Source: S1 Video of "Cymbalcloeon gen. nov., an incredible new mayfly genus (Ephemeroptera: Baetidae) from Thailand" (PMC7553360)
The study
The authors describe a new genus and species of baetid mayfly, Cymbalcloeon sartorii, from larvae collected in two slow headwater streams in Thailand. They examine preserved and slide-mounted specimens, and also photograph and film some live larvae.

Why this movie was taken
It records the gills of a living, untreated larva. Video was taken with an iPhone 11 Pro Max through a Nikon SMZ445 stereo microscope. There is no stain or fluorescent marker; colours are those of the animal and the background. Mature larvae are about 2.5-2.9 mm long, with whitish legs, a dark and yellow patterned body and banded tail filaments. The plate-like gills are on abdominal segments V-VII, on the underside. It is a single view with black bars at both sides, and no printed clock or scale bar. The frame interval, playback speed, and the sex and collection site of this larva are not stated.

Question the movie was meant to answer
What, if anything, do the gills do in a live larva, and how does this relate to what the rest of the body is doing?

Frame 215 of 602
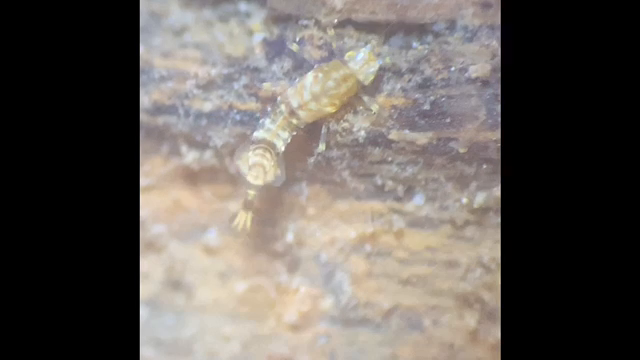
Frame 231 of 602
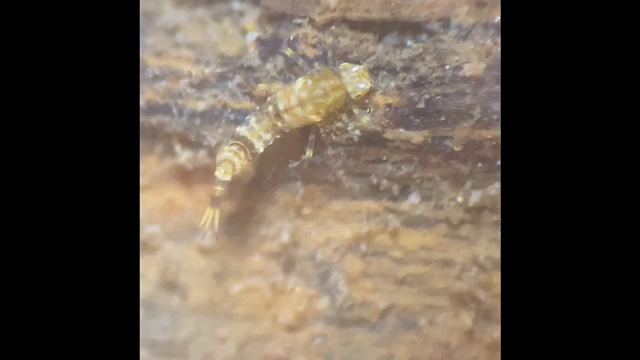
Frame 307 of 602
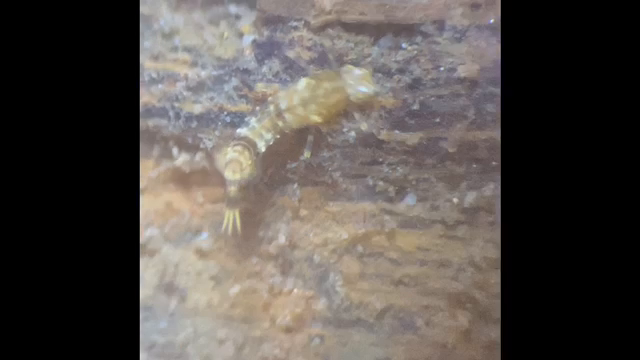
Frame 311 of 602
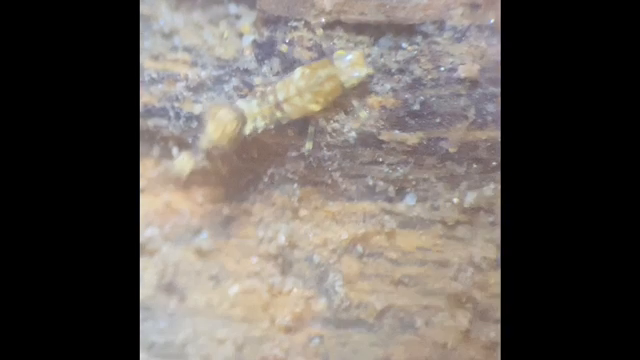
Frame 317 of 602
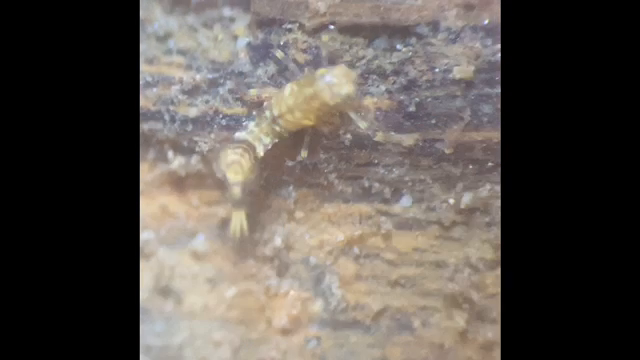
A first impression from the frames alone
Gill plates open and close on both flanks with little change in abdominal pose. Seen: a translucent skirt stands out on both sides of the hind segments at 215 and 223, is largely drawn in at 231, and is out again at 241. Earlier closer-sampled notes recorded spread-tuck cycles at 215-231 and 299-307 with the abdomen almost still. Roll should expose one side while hiding the other, so bilateral change favours muscles at the gill bases. Established: rhythmic gill beating ventilates many mayfly larvae. Inference: this three-segment ventral gill set is an active pump in a slow-water animal. Beat rate is unknown because the frame interval is not given and a faster beat could be aliased.

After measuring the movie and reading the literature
Mayfly larva flaps both gill sets together
One living Cymbalcloeon larva repeatedly spreads and tucks the gill plates on both sides of its rear abdomen, at least briefly while the abdomen holds almost the same pose, and this is the fast "cymbal-like" gill beat that its discoverers already reported from this very video.

The strongest limits come first: there is one larva, one movie, alternate frames only, and no test of water flow, muscle drive or a dead larva. Within those limits the gills do open and close. By eye, the pale plates beside the hind segments tuck four times and spread again between frames 215 and 241, and tuck at 299 and 305 with spreading between and after. Measurement finds nine tucks on the right over five registered stretches. The left has a tuck in the same frame in six of nine and within one decoded frame in seven. Two right tucks have no left partner.

Posture matters more than the first reader allowed. In 215-239 the abdomen turns over 22 degrees, and from 241 to 293 it swings widely. In 153-175 gill exposure follows side-sway (r about 0.9). Even in the stillest stretch, exposure goes with apparent length (r = 0.82, 7 frames), which suggests some pitching. I therefore compared frames in nearly the same pose. Of nine strictly matched pairs, one shows a large change on both sides: frames 305 and 307, where the abdomen shifts 2.9 pixels and turns 0.3 degrees, yet the gill signals change by 8.6 and 7.9, against 2.4 and 1.5 the other way in control zones. The enlarged frames agree. With looser matching, 11 of 32 pairs differ on the right and the left agrees in direction in all 11, but these pairs share frames.

Active, near-synchronous beating is the best explanation, aided by the authors' own report. Passive drag cannot be formally excluded. A rhythm near 6.4 file frames appears in the right gill when two stretches are pooled (p = 0.04, uncorrected), but not in the left or in single stretches, and could be an alias, so no beat rate is claimed.

The finding is already in the source paper. Its text describes fast, near-synchronous gill movement in resting larvae, cites this video, compares it to cymbals, and gives 11.69 movements per second (8.77-14.50, n = 5). It also discusses slow water and fewer gills as reasons. Figures 1, 2, 3, 6 and 7 show the plates but none plots the beat. A later paper on the species mentions swiftly swinging abdomens. That the plates pump water is inference from other mayflies. What is left is a possible link between sway and gill spread in one of three tested stretches, confounded and of small interest.

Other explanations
1. Roll, pitch or bend alone changes what is visible. For: angle r about 0.9 in 153-175; length r = 0.82 in 295-307. Against: both sides change together at nearly identical pose and length in 305/307, and no angle relation in 215-239. About 3% as sole cause; it probably adds to apparent exposure elsewhere.
2. Plates passively dragged as the abdomen moves. For: fast swings in much of the movie; even in 299-307 the abdomen moves 2.4-5.1 px between decoded frames, and motion in undecoded frames is unseen. Against: plates cycle repeatedly without matching swings. About 1-2% as sole cause, but this is the rival least tested; a freshly killed larva would be needed.
3. Focus, compression or background. For: left control zone is as noisy as the gill in 215-239; blur during swings. Against: plate outlines are visible on both sides and 305/307 controls barely change. About 1%.

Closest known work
PMC7553360 (source, opened): same species, same video, same near-synchronous beat, with a rate and the slow-water and respiration reading; nothing in the first reader's finding is left as new. PMC12750104 (opened at gill and movement passages): same species in China, nymphs clinging to pebbles with 'abdomens swinging swiftly'; no gill-beat measurement in those passages. PMC12796944 and PMC11597413 (Cloeon; search abstracts only, not opened) are related baetids, not tests of this finding.

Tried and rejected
Tracking through most of 243-279 failed (scores mostly 0.5-0.77, implausible angles); 241-293 excluded from measurement. Kymograph too coarse to use. Single-stretch periods not significant: right p = 0.07 (153-175), 0.32 (215-239), 0.11 (295-307); left 0.31, 0.38, 0.23; left pooled 0.42; right pooled over three stretches 0.23. In 215-239 the best-supported period is in abdominal angle (11.9 frames, p = 0.01), not in the gills. Strict pose matching left only one clear two-sided pair; pairs 225/231 and 297/301 moved opposite ways on the two sides, though by little on the right (-3.3/+3.8 and +1.2/-10.0). Left control zones vary by up to 15 in matched pairs, so left values alone are weak. No beat rate claimed. Kinematics searches gave no closer measured result; Gillies' older paper was not available to open.

